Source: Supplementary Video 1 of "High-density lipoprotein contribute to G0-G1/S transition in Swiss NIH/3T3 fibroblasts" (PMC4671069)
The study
The authors synchronise Swiss NIH/3T3 mouse fibroblasts at quiescence, let them re-enter the cycle, and examine how cells handle cholesterol, cholesteryl esters and HDL in resting and cycling states.

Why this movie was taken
It is one of a pair comparing labelled HDL in quiescent and proliferating living cells. By file number and supplementary legend this is the quiescent one: contact-inhibited cells at about 4.0x10^4 cells/cm2 (the frames carry no label to confirm this). Cells were incubated for 1 h at 4°C with HDL carrying the red fluorescent lipid dye DiI, washed with PBS, then followed for up to 1 h at room temperature. Single greyscale panel; brightness is presumably DiI fluorescence. Widefield microscope, 20x objective. The 80 frames have no clock or scale bar; frame interval is not stated. Nominal resolution in the study was 0.3 µm/pixel, but the movie may have been resized.

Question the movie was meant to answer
What happens over time to the DiI-HDL signal in contact-inhibited cells after washing, and where is it?

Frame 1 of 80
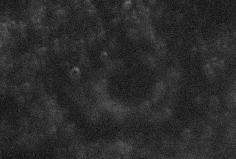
These are Swiss 3T3 fibroblasts, presumably contact-inhibited and resting in G0, with little need for new membrane. HDL is a small particle, about 10 nm across, with apolipoprotein A-I around a lipid core. In other cells it docks on receptors such as SR-BI, which passes cholesteryl esters into the membrane without taking in the whole particle; HDL can also accept cholesterol from the cell, or be endocytosed and in part released again. At 4°C particles bind but endocytosis nearly stops, so washing and warming should let the cells reveal whether they internalise, keep or release what they bound. DiI reports lipid, so it can leave the particle and enter cell membranes.

At the start, the cells carry only a weak, patchy DiI signal. In the central cell it forms a diffuse band around a dark oval, probably the nucleus, which lipid dye does not enter. That pattern suggests some dye already lies in perinuclear cytoplasm or membranes, although widefield blur and autofluorescence could contribute and surface-bound HDL cannot be separated from it. A few brighter spots, including one small ring beside this cell, could be clustered HDL, vesicles or dye aggregates. Cell borders are unclear, and one frame cannot show uptake or release.

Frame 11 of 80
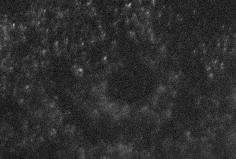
The resting cells hold DiI in many small, discrete spots over the area surrounding the central cell's perinuclear region, and most of these stay put. They emerge together, are sharpest midway, then broaden and fade together by the current frame, so focus rather than HDL traffic best explains the change in their brightness. Fixed relative places are what HDL clusters held at the membrane or stuck to the substrate, or stalled endosomes, would show. Each is probably more than one 10 nm particle, though its size cannot be resolved here.

One site does move. The small ring I noted earlier now shows a compact bright spot with a faint halo, and a fainter spot lies on the side away from the nucleus. While the surrounding spots hold still, the fainter one slides toward the nucleus and closes about a third of the gap to its bright neighbour. So sustained a displacement, relative to fixed neighbours, suggests a carrier on the cell surface or a slow vesicle rather than a focus effect. A second bright spot closer to the nucleus has not moved.

The perinuclear haze persists around the dark nucleus, strongest on one flank, and stays softer than the spots. It may be a second pool, of dye in deeper membranes or of autofluorescence; the frames show no transfer from spots to haze.

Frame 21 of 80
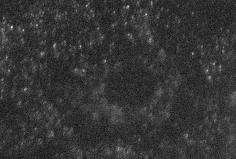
Two DiI deposits beside the central cell's perinuclear region travel toward its nucleus, while the resting cells' many other spots stay where they were. Since the last frame both have advanced by roughly a tenth of a nuclear width beyond the shared drift. The one nearer the nucleus passes ahead, so their axis turns by about 30 degrees and, after a closest approach midway, the gap begins to widen. The bright spot closer to the nucleus has also begun to creep the same way. Movement in one direction over many frames, through both sharp and blurred views, is unlike diffusion or defocus. It fits clusters carried on a flowing cell surface, or slow vesicles; it does not by itself show endocytosis.

The leading spot of the pair and the spot closer to the nucleus lose about half their brightness relative to fixed neighbours, whereas the trailing one does not. They may be unloading lipid or moving to another depth.

Elsewhere the spots sharpen together, blur, then partly return in the same arrangement, so focus explains most of their apparent loss. The perinuclear haze stays diffuse and does not clearly brighten, so there is no sign of DiI from these spots collecting there.

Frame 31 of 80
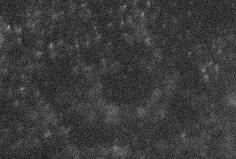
The pair of DiI deposits keeps moving toward the central cell's nucleus even as both fade. The leading one makes its largest advance so far, about a sixth of a nuclear width, and the trailing one much less, so the gap between them nearly doubles. The bright spot closer to the nucleus also creeps on in the same direction. Since the two members travel at different speeds, they are separate carriers and not one rigid structure. Actin flow beneath the dorsal membrane or slow vesicle transport could do this. In Swiss 3T3 fibroblasts, beads bound to the lamellipodial surface are swept rearward with the actin network (PMC5299216).

All three movers dim further relative to fixed neighbours, so lipid may be leaving them, or they may be changing depth on the way to the thicker cell centre.

The resting cells' other spots sharpen early on, blur across the whole field, then partly recover in the same arrangement. The side cluster keeps its geometry, as expected of tethered or substrate-bound HDL. The image grain is rising while displayed brightness holds, so true dimming by bleaching or release may be hidden by display scaling.

The perinuclear haze persists. A small patch beside the nucleus stands out again as focus partly recovers, but it was visible earlier and does not count as DiI arriving there.

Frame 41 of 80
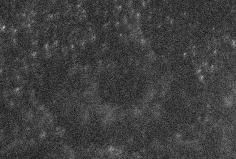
The resting cells' DiI stays in two populations: most spots are fixed, and a few near the nucleus still creep inward. After the field blurs early in this interval, the fixed spots return by the current frame in the same pattern. The spots beside the central cell and the row above its perinuclear region keep their spacing and shift together with the nucleus, so this displacement is stage or sample drift. Return in place argues against these deposits dispersing. It does not show that they kept all their DiI, because grain has risen while displayed brightness was held up.

The separated pair and the spot closer to the nucleus can still be followed, though faintly. Each has advanced only slightly and now has less than half the brightness of fixed neighbours that it was matched with or outshone at first. Their slowing and dimming fit carriers reaching the thicker perinuclear cytoplasm, losing lipid on the way or leaving the focal plane; the movie cannot choose between these.

The perinuclear haze remains when the spots blur, so it probably lies at a different depth. The small patch beside the nucleus softens with the rest of the field, as expected of a focus change. Endocytosis at the fixed sites without displacement would look the same as no uptake.

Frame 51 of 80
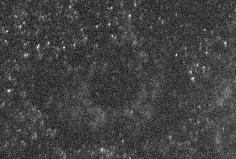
The resting cells keep most DiI at the same sites, while two faint spots continue toward the central cell's nucleus. The outer one of the old pair and the spot nearest the nucleus each advance a little past their fixed neighbours. The pair's leading member stays almost still and becomes hard to separate from the haze. This slow inward creep beside stationary spots means the cell moves only some of its deposits.

The fixed spots sharpen unevenly across the whole field, with one brief softening, and are crisper now than at the start of the interval. Since the medium was washed, the extra spots are almost certainly existing ones coming into focus, not new binding. Their crispness does not exclude bleaching or lipid loss, because the grain has kept rising and displayed brightness is evidently rescaled.

The row above the perinuclear region and the cluster beside the cell shift by the same amount as the nucleus and keep their spacing, as tethered clusters, stuck particles or stalled vesicles would. Few spots lie over the nucleus and its flanks. HDL added to spread cells would have limited access beneath them, so fixed spots could be particles on exposed dish or on thin cell margins. The movers lie in and beside the spot-poor zone, which favours their belonging to the cell. The haze stays diffuse.

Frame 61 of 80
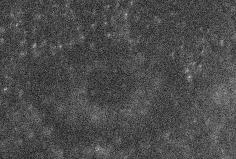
The central cell still draws two faint DiI spots inward, while the resting cells' other deposits remain fixed. The outer member of the old pair moves on by roughly a tenth of a nuclear width, and the other spot creeps along the nuclear rim. Both have only about a third of the brightness of fixed neighbours and are clearer as continuous paths over many frames than in any one. The pair's leading member is no longer recovered. It may have unloaded its DiI, merged visually with the haze or left focus.

The fixed spots soften together, partly recover, then dim again by the current frame, mostly through focus. The row above the nucleus and the cluster beside the cell share one small displacement and keep their spacing, which fits anchored clusters, stalled vesicles or particles stuck to the substrate equally well. Grain continues to rise, so a real fall in DiI signal by bleaching, release or dilution is likely underneath the held-up brightness.

The perinuclear haze rings the dark nucleus and is at least as clear when the spots blur, as expected of a different depth. It shows no sustained gain. Beyond the side cluster a diffuse patch, probably a neighbour's haze, has become more prominent; with changing focus and scaling this need not mean DiI arriving.

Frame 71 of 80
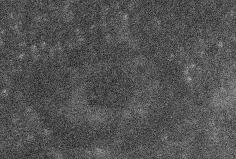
The resting cells still hold DiI at the same fixed sites, and the dimmer spots by the current frame do not establish release. The spots sharpen together early, blur, partly return and dim again. Both the row above the perinuclear region and the cluster beside the cell keep their layout as they shift slightly with the nucleus.

The inward movement of the two remaining movers probably continues. A faint signal lies further along each path, one approaching the nucleus and one by its rim, but both are near the limit of detection and could be confused with haze.

Within the side cluster, the outermost spot is clear early but cannot be found reliably later, while its close neighbours remain visible. This is what local lipid transfer, detachment or bleaching of one deposit might look like. The spot was already faint, however, and a slightly different depth would also hide it, so I would not call it an event unless it stays missing when focus returns.

The perinuclear haze keeps its ring around the nucleus without lasting gain, so the few inward-moving deposits bring no measurable increase there. Slow lipid transfer too dilute to see remains possible.

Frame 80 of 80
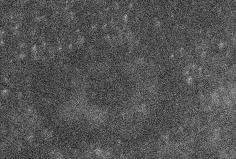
The resting cells end the movie with most of their DiI still at the same sites. The outermost spot of the cluster beside the central cell, which I had flagged as a possible loss, reappears in its old place as its neighbours sharpen and is still faintly present at the end. Lipid transfer, detachment or bleaching would not restore it, so its disappearance was a change of focus. The row above the perinuclear region also recovers with its spacing intact. The haze shows no lasting gain.

Overall, these cells show two kinds of deposit. Most are immobile, and a few near the nucleus move slowly inward: the outer member of the early pair has covered about two thirds of a nuclear width, its partner nearly half before it was lost, and the spot by the nuclear rim more than a third. The last part of these paths is faint. They dimmed relative to fixed neighbours as they went, through unloading or a change of depth. Surface flow and slow endosomal transport both fit, so uptake is possible but not shown.

The fixed deposits may be membrane-bound HDL, substrate-stuck particles or stalled vesicles. Grain has risen about threefold at similar displayed brightness, so total DiI probably fell, by bleaching, release or dilution. Low lipid demand in G0 cannot be tested without the proliferating cells, and DiI says nothing about the fate of apolipoprotein A-I.

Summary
HDL carries cholesterol and its esters. In other cells it can dock on SR-BI and pass lipid into the membrane, accept cholesterol, or be endocytosed and in part resecreted (PMC3795453). These presumably quiescent fibroblasts bound DiI-HDL in the cold; warming should have let them process it. In frame 1 the central cell shows soft haze around a dark, probable nucleus and a few spots. Many discrete deposits appear by frame 2 as focus improves. Most then stay in place to frame 80: the side cluster and the row above the nucleus keep their spacing and shift only with the sample. A few deposits near the nucleus behave differently. A pair and a single spot move steadily inward, by about two thirds, nearly half and more than a third of a nuclear width, while dimming relative to fixed neighbours. The haze around the nucleus gains no lasting signal. Grain rises about threefold while displayed contrast is held, so the true DiI signal probably fell to about a third or less. Real elapsed times are unknown.

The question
This movie answers partly. Most DiI stays in fixed deposits around the central cell's perinuclear region, few of them over the nucleus. A minority moves slowly toward the nucleus, clearly up to about frame 50 and less certainly afterwards. A weaker perinuclear pool is present from frame 1 and does not detectably grow. Whether fixed deposits sit on the membrane, in stalled vesicles or on the dish is not resolved, nor whether the movers are on the surface or inside. Bleaching, release and dilution cannot be separated. Apparent retention is not evidence of stable signal, because brightness seems to be rescaled; in the companion proliferating movie the displayed signal falls strongly. DiI also cannot report whole-particle uptake: on contact with a synthetic bilayer it leaves HDL within milliseconds, while apolipoprotein A-I and cholesteryl ester stay behind (PMC5698431).

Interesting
First, the inward movers. Movement is quite certain for frames 2–50, its cause is not. In Swiss 3T3 fibroblasts actin flow carries beads bound to the lamellipodial surface rearward (PMC5299216), and slow endosomes are equally possible. Actin inhibitors, dynamin inhibition and a surface quencher would separate these.

Second, the movers dim about fourfold to sixfold for the two brightest and about twofold for the third, relative to fixed spots, and do not recover when focus returns. They may unload lipid or change depth. Z-stacks with two-colour HDL would tell.

Third, the fixed spots are so rigid, and so scarce around the nucleus, that some may be HDL on the exposed dish. Excess unlabelled HDL, cell-free dishes and a membrane marker would test this.

Fourth, the haze begins stronger on one flank of the nucleus and ends more even, while a neighbour's diffuse patch becomes more prominent. Redistribution, depth and uneven illumination all fit; unlabelled cells and organelle markers would help.

